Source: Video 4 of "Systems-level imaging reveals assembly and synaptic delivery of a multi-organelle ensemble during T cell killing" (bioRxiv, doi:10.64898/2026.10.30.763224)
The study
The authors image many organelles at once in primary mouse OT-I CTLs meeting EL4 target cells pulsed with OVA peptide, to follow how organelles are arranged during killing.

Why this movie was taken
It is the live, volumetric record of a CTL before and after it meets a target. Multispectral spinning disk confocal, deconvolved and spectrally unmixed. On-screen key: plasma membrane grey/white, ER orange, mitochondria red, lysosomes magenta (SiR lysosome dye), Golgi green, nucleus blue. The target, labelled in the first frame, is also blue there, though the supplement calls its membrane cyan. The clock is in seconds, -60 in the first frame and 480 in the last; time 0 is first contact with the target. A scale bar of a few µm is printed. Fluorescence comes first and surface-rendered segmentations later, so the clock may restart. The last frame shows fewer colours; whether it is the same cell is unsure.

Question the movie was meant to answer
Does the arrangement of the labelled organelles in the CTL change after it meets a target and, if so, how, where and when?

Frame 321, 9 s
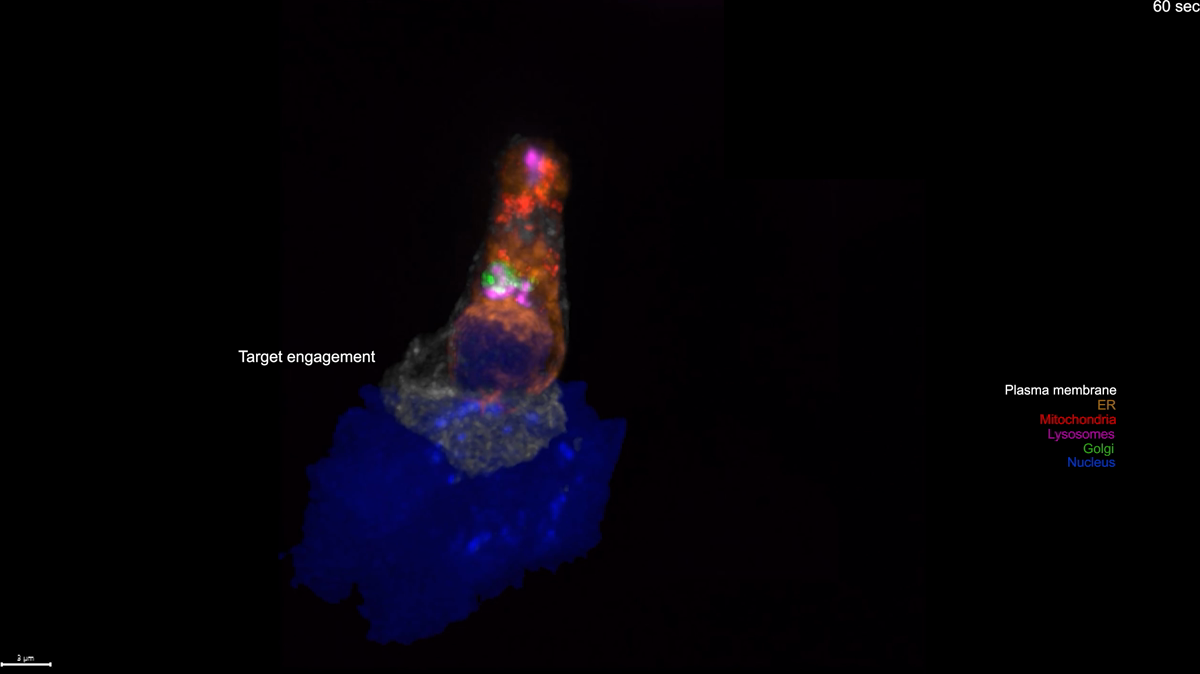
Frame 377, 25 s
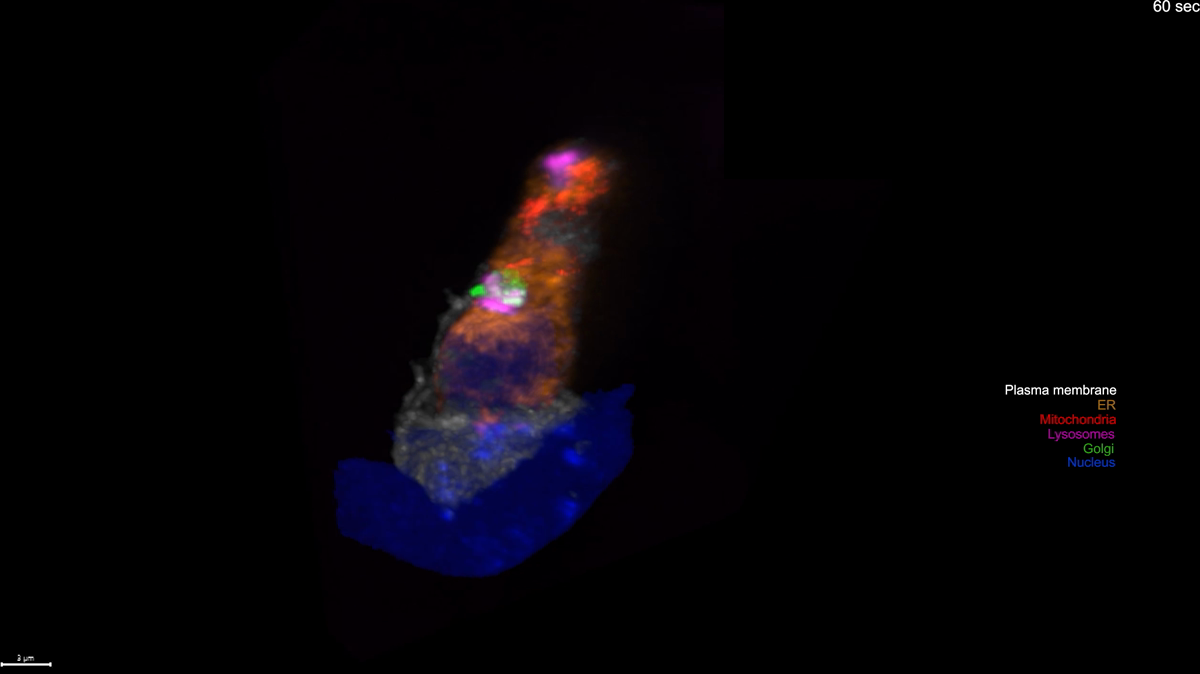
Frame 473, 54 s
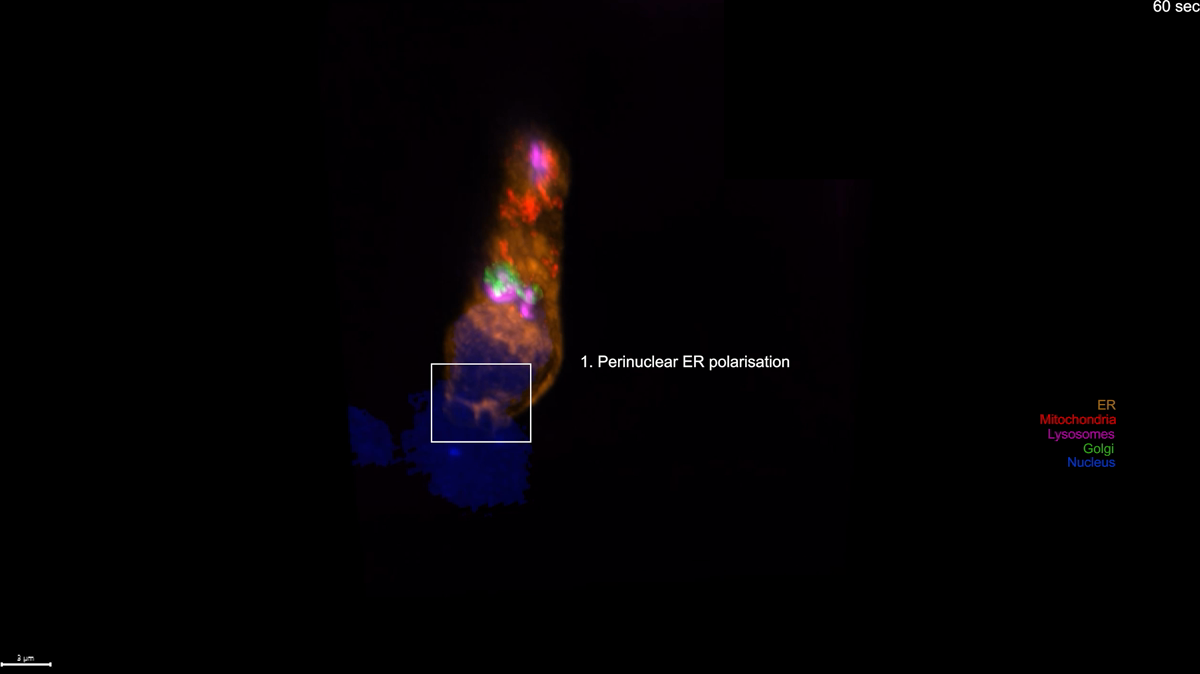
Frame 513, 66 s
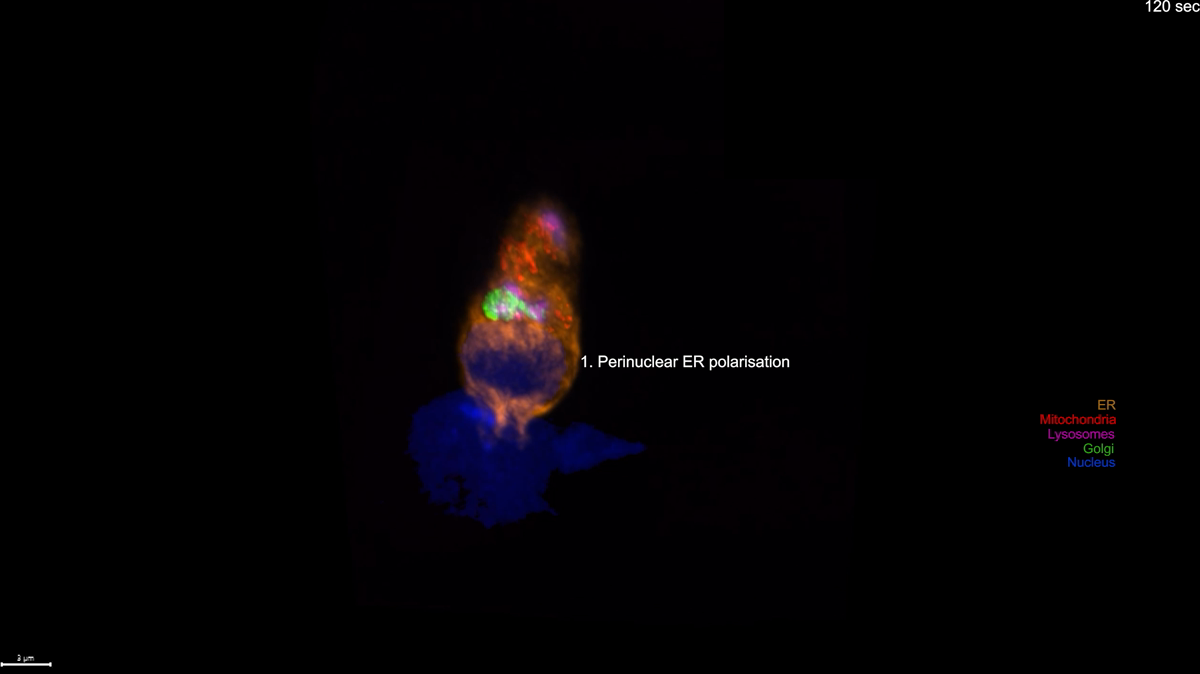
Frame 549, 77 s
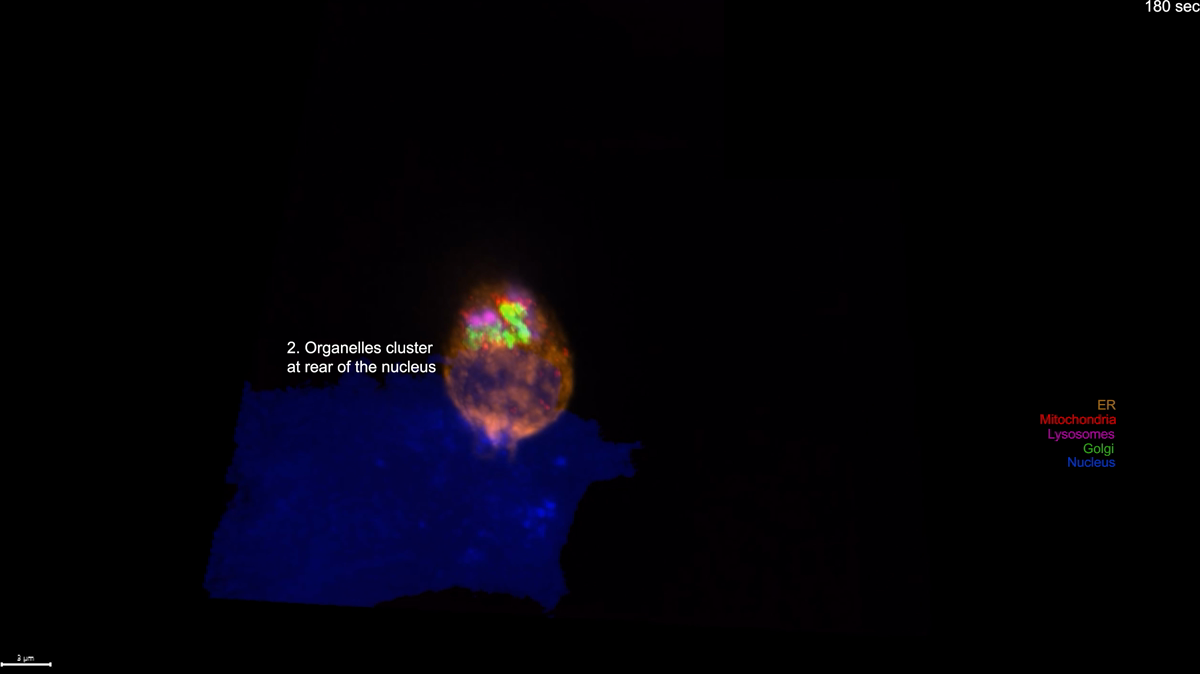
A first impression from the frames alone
ER fingers enter the contact zone before any other labelled organelle, then appear to shorten. Seen: at 0 s only a smooth thin ER rim lies ahead of the nucleus. At 60 s short irregular ER projections enter the organelle-poor contact zone. At 120 s they are thicker and finger-like and overlap the target. At 180 s they look shorter, and in the turned view mostly a thick ER band remains at the contact. The Golgi and lysosomes stay behind the nucleus throughout. The authors label ER polarisation, but the finger shape and apparent transience are not explained by the background. Inference: they could be early calcium-entry platforms, guides for later docking, or ER pushed forward passively as the uropod starts to contract. The 60 s surface model misses them, and the view changes between volumes.

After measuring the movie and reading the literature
Brief ER prongs at one killer cell's contact
As a killer T cell grips its target its ER reaches the contact first, as the authors already report, and in one cell (of the three or four we could look at) this ER briefly ended in two short prongs that later gave way to a smooth band; why they form was not tested.

What could not be tested comes first. There is one volume per minute, no unpulsed target, and no tubulin or STIM1 label beside the ER, and my attempt to register the target between volumes failed. So nothing here decides why the prongs form. They were seen in one cell, out of three or four in which whole ER could be viewed.

In that cell, the space between nucleus and contact is almost empty of labelled organelles at 0 s, with a single smooth ER arc. By 60 s small ER spikes project from it. By 120 s there are two prongs, the longer about 25 pixels, or 1.5 µm if the blurred scale bar reads 3 µm. They have the colour of ER and do not depend on how the target is clipped. Golgi, lysosomes and mitochondria stay behind or over the nucleus. The first reader's description of these stages holds.

The shortening is partly real and partly viewpoint. At 180 s, before the camera turns, one measure makes the prongs half as long and another only a quarter shorter; the rest of the loss happens while one still volume is rotated. The paper's fixed-view panel, which appears to be the same cell, shows a spike at 2 min, a stub at 3 min and a smooth rim from 4 min, so they are transient there. On screen the tips move forward by 11 pixels and the rim by 16-18, which suggests that the rim catches up rather than that the prongs retract. That is inference, without a target reference and with a possible camera change at the cut.

The authors already report the main result: perinuclear ER extends to the synapse within about a minute and arrives at about 100 s, before the other organelles, in six cells. Their arrows mark the prong site, and they report early front ER-plasma membrane contacts and ER calcium loss. The passages read do not describe prong shape or fate; Fig. 4 was read only as legend and text.

The nearest precedent is PMC4956410: in Jurkat cells on glass, ER tubules extend along microtubules and are returned by actin flow. What remains new is one primary CTL on a live target, seen from the side. Advancing perinuclear ER is my preferred account (about 55%); calcium-entry tubules, interlocked projections, nuclear bulges and projection artefact remain open, and a bright blue patch beside the left prong fits the projections or bulges. The useful test is ER with MAPPER or STIM1 and EB1 every 5 s against a registered target, pulsed and unpulsed.

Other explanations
1. Microtubule-guided ER tubules that form ER-plasma membrane calcium-entry contacts, about 25%. For: MAPPER foci at the early front contact (Video 7; Fig. 5d, 0-120 s); Jurkat synapses show EB1-tipped ER tubules extending and being swept back. Against: no STIM1, tubulin, or whole ER with MAPPER in the same cell; the authors say MAPPER does not show activity.
2. ER in CTL projections interlocked with target folds, or lining small nuclear bulges, about 12%. For: a bright blue patch abuts the left prong at 120 s and overlaps the prong region at 180 s, and a looped ER outline lies beside the prongs; early CTL contacts are interdigitated by EM. Against: plasma membrane extends well beyond the prongs, so no invagination is needed. Unresolvable here: target membrane and CTL nucleus both carry TagBFP.
3. Projection, unmixing or deconvolution artefact, about 8%. For: z-step 500 nm, every view is a projection, and the prongs shrink on turning. Against: they appear in three volumes, keep ER hue, and the right prong has no bright blue patch beside it at 120 s.
4. Guides for later docking: no evidence for or against; the later view is turned.

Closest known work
Nearest: PMC4956410 (opened). Jurkat cells on anti-CD3 glass, TIRF every 5 s; ER tubules extend along microtubules/EB1 from the actin-poor centre towards the lamellipod in 16 of 20 cells, and retract or are swept back by actin. Same: transient ER extensions at a T cell contact, then a central ER mass. Differs, and all that is left as new: prong-shaped ER ahead of the nucleus in one primary mouse CTL on a live target, seen from the side.
PMC11491372 (opened): B-cell ER redistributes to the synapse on coated surfaces; no live prongs.
PMC3936284 (opened): early CTL-target contacts interdigitate, then flatten; surface projections, not ER.
PMC8302442 (opened): OT-I CTL with EL4, calcium rise at mean 55 s, tail retraction at 92 s; matching timing, no ER shape.
PMC8583858 (opened): Orai1 at the synapse, peak 15 min; no ER shape.

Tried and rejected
Mitochondrial colour in the prongs: not supported. Clipping of the target making the prongs: rejected, same length at 120 s with and without. True retraction: not supported but not excluded; tips moved forward on screen and target registration failed. Automatic measurement at 0 s and in grey-membrane views: mask failed, not used. Repeat in Video 6: no prongs, though segmentation may smooth them. Front brightness as proof of ER accumulation: weakened, fixed box on a moving cell. Not run: unpulsed targets (none provided), view of Fig. 4 and Video 5.

